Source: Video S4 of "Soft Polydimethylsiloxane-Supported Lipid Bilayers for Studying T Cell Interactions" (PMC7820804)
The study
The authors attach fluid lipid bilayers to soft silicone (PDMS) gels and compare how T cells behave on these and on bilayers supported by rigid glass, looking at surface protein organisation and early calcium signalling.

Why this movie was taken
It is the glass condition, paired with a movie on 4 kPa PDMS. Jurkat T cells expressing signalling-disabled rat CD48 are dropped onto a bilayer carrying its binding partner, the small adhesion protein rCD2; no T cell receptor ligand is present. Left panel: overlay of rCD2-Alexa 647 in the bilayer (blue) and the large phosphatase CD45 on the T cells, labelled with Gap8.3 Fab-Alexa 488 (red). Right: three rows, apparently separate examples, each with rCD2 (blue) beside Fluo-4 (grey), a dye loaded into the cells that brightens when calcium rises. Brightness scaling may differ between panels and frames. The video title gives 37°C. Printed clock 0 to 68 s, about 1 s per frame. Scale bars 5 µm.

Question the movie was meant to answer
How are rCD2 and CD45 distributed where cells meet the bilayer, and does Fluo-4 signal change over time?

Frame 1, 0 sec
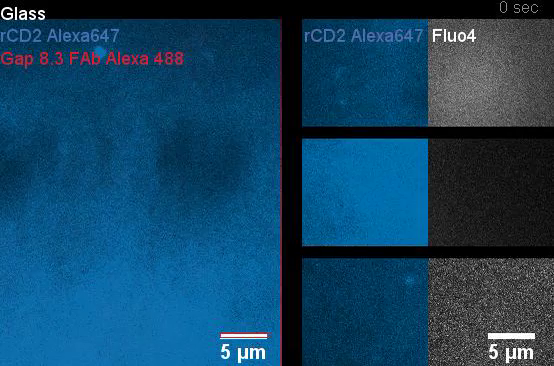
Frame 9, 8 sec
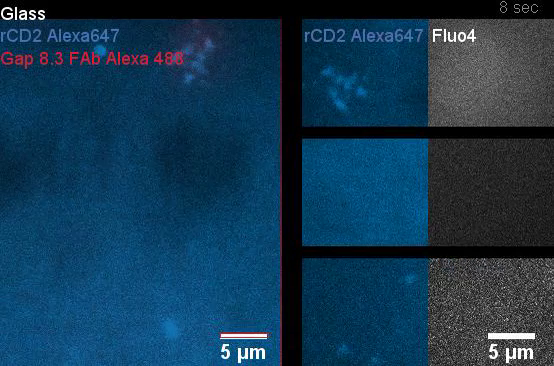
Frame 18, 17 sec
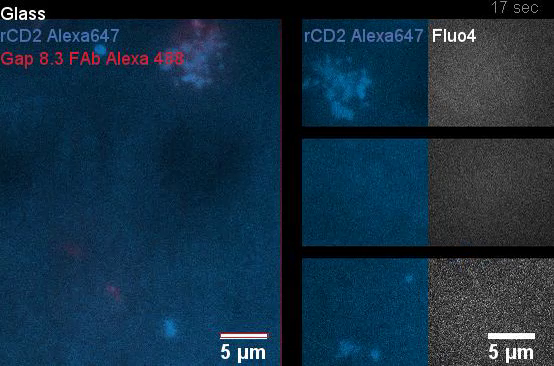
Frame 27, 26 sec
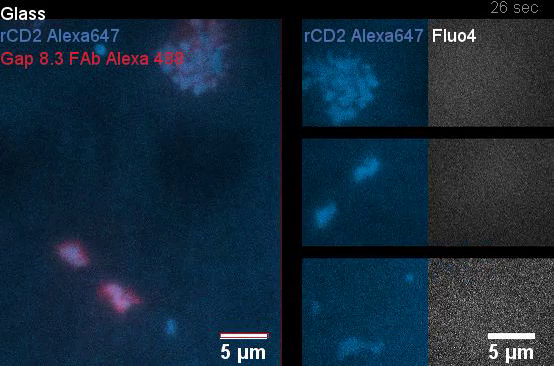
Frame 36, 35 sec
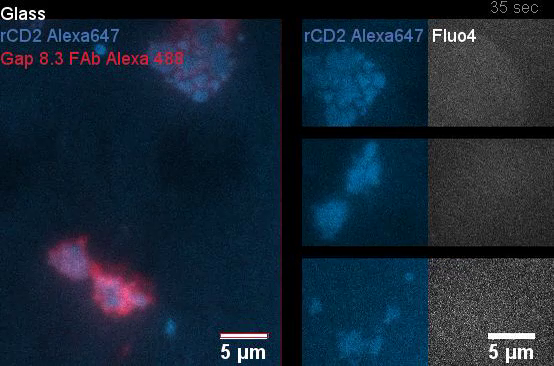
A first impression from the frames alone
Calcium delay may follow how unbroken the adhesion is, not its total area. Frames: the top cell binds rCD2 from 0 s and makes a broad but granular footprint of roughly 1 µm domains split by rCD2-poor seams; it jumps only at 57 s. The bottom cell, with small scattered contacts from about 8 s, jumps at about 54 s. The middle cell makes smooth, continuous micrometre-wide patches from 19-20 s and jumps at 43 s, about 24 s later. So the most continuous adhesion fires fastest and the larger mosaic fires late. Inference: if ligand-free triggering needs receptors to stay for some time inside one uninterrupted CD45-poor zone, the size of single patches would matter and summed area would not. Three cells, unknown receptor levels and a chance triggering step could give the same order.

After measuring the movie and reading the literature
Adhesion patch continuity does not clearly set calcium timing
Three T cells raised calcium about 24 to 57 seconds after gripping a ligand-free membrane; the one with the widest smooth grip did fire soonest, but three cells that differ in several ways cannot show why, and a 2019 study had already proposed and partly tested this idea.

The tests this idea needs cannot be run here: many cells with CD45, rCD2 and calcium together, receptor-deficient cells, and bilayers without ligand. What follows is three cells, with CD45 readable in two.

A T cell settling on a membrane that carries only a small adhesion protein can still release calcium. Kinetic segregation says receptors linger where the large phosphatase CD45 is squeezed out. The first reader proposed that the unbroken extent of adhesion, not its total area, sets the delay.

All three jumps are real, at 57, 43 and about 54 s. The top footprint is granular: its widest locally bright domain is about 1.9 µm, like the bottom's, against 3.0 µm in the middle. The middle cell's delay is 24 s from rCD2, but about 30 s from first CD45 signal at the same sites.

Evidence is mixed. Against the idea, at two of four settings the top cell at 24 s, and at a third by 30 s, already held a larger connected patch than the middle cell did just before firing, yet stayed silent until 57 s; only the strictest setting reverses this. The middle contact also starts as two patches. For the idea, CD45 can be read in the top and middle cells, because their right-hand panels are rotated crops of the left panel. In the middle cell a CD45-poor core grows to about 7 µm² in one patch two seconds before the jump. I had missed this with a finer-scale measure, and it counts toward the reader. The top cell shows only modest seam-scale separation from 40 s and no drop with depth, though it is several-fold dimmer in CD45, which is also a confounder. In the soft-gel movie two scorable cells fired with patches of roughly 2 µm² or less; patch and total area rank them alike.

The idea is not new. PMC6628812 predicted that one large contact triggers sooner than two of equal combined size, found faster triggering with faster growth, and shortened triggering by enlarging contacts. PMC7859345 found that nickel-chelating lipid, present here at 2%, itself drives calcium and that CD45 exclusion alone was insufficient.

The best account is variation among three displayed cells, with growth, CD45 level and nickel lipid unresolved. Width of the smooth, CD45-poor zone remains compatible with the order but is not singled out, and no cause was tested. What would be left as new is only that seams inside one footprint act as boundaries, and this movie does not show it.

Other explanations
1) Contact growth or absolute size sets the delay, as tested in PMC6628812 (about 12%). For: the middle gains about 41 µm² in 24 s, the bottom about 27 µm² in 46 s. Against: the top also grew fast (34 µm² by 25 s) and fired last (1 of 3 cells contradicts).
2) The size of the single unbroken CD45-poor zone sets the delay, the reader's idea (about 13%). For: widths 3.0 v 1.9-2.0 µm; the middle's CD45-poor core reaches about 7 µm² two seconds before the jump, near the 6 µm² median contact area at calcium release in PMC6628812 (different definition), while the top shows no such broad core by the depth profile. Against: connected rCD2 area ranks the top above the middle at 3 of 4 settings; in the upper-left patch the CD45-low area has slightly less rCD2 (67 v 72), so it is not simply the adhesion zone; the top is dim, so a core could be missed; bottom has no CD45 channel, so the needed three-cell test cannot be run.
3) Nickel-chelating lipid drives or contributes to triggering (about 10% as the main cause; may also act together with the others). For: 2% DGS-NTA(Ni) here; in PMC7859345, 2 wt% without ligand gave 24% responders and CD45 exclusion alone was insufficient. Against: different preparation; no such control in this movie.
4) Clock and display: zero may be arbitrary. The bottom trace resembles Fig. S6b shifted by about 29 s (inference). It shifts landing estimates but does not create the jumps.

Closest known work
Nearest: PMC6628812 (Fernandes 2019; opened, passages): CD48 Jurkat on rCD2 bilayers with Fluo-4. Prediction 3 is that one large contact triggers sooner than two of the same combined size (over sevenfold in probability on merging). It reports faster triggering with faster growth, and up to 30 s shorter times with cytochalasin D, which enlarged contacts (on IgG-coated glass). Left as new: only the reading that seams within one footprint act as boundaries, which is not shown here.
PMC7859345 (Dam 2021; opened, passages): rCD48 Jurkat; nickel lipid itself induces calcium, CD45 exclusion alone insufficient. No patch-continuity measure in the passages read.
PMC10036606 (Jenkins 2023; opened, passages): 5-10-fold larger contacts with CD2 overexpression, responses on null pMHC 20% to 65%. Fraction, not delay by patch continuity.
PMC8488633 (Chen 2021; opened, passages): trapping or slowing receptors in contacts starts signalling with contact area unchanged.
PMC13450421 (pore-size-dependent ligand-free activation; abstract opening only).

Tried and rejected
My first reading, that the middle cell had no CD45 deficit before its jump, was too strong: the fine-scale test missed a broad core, which the patch-by-patch test found. The merged-patch depth profile was split because the two patches differ in CD45 brightness. Fluo-4 leak into CD45: no step at 43 or 57 s beyond frame noise and no consistent spatial match. Independence of the rows from the left panel: two are not independent. Four segmentations: rank depends on setting. Segmentations before contact was visible are noise and unused. A search for patterned patches with calcium timing returned nothing relevant.

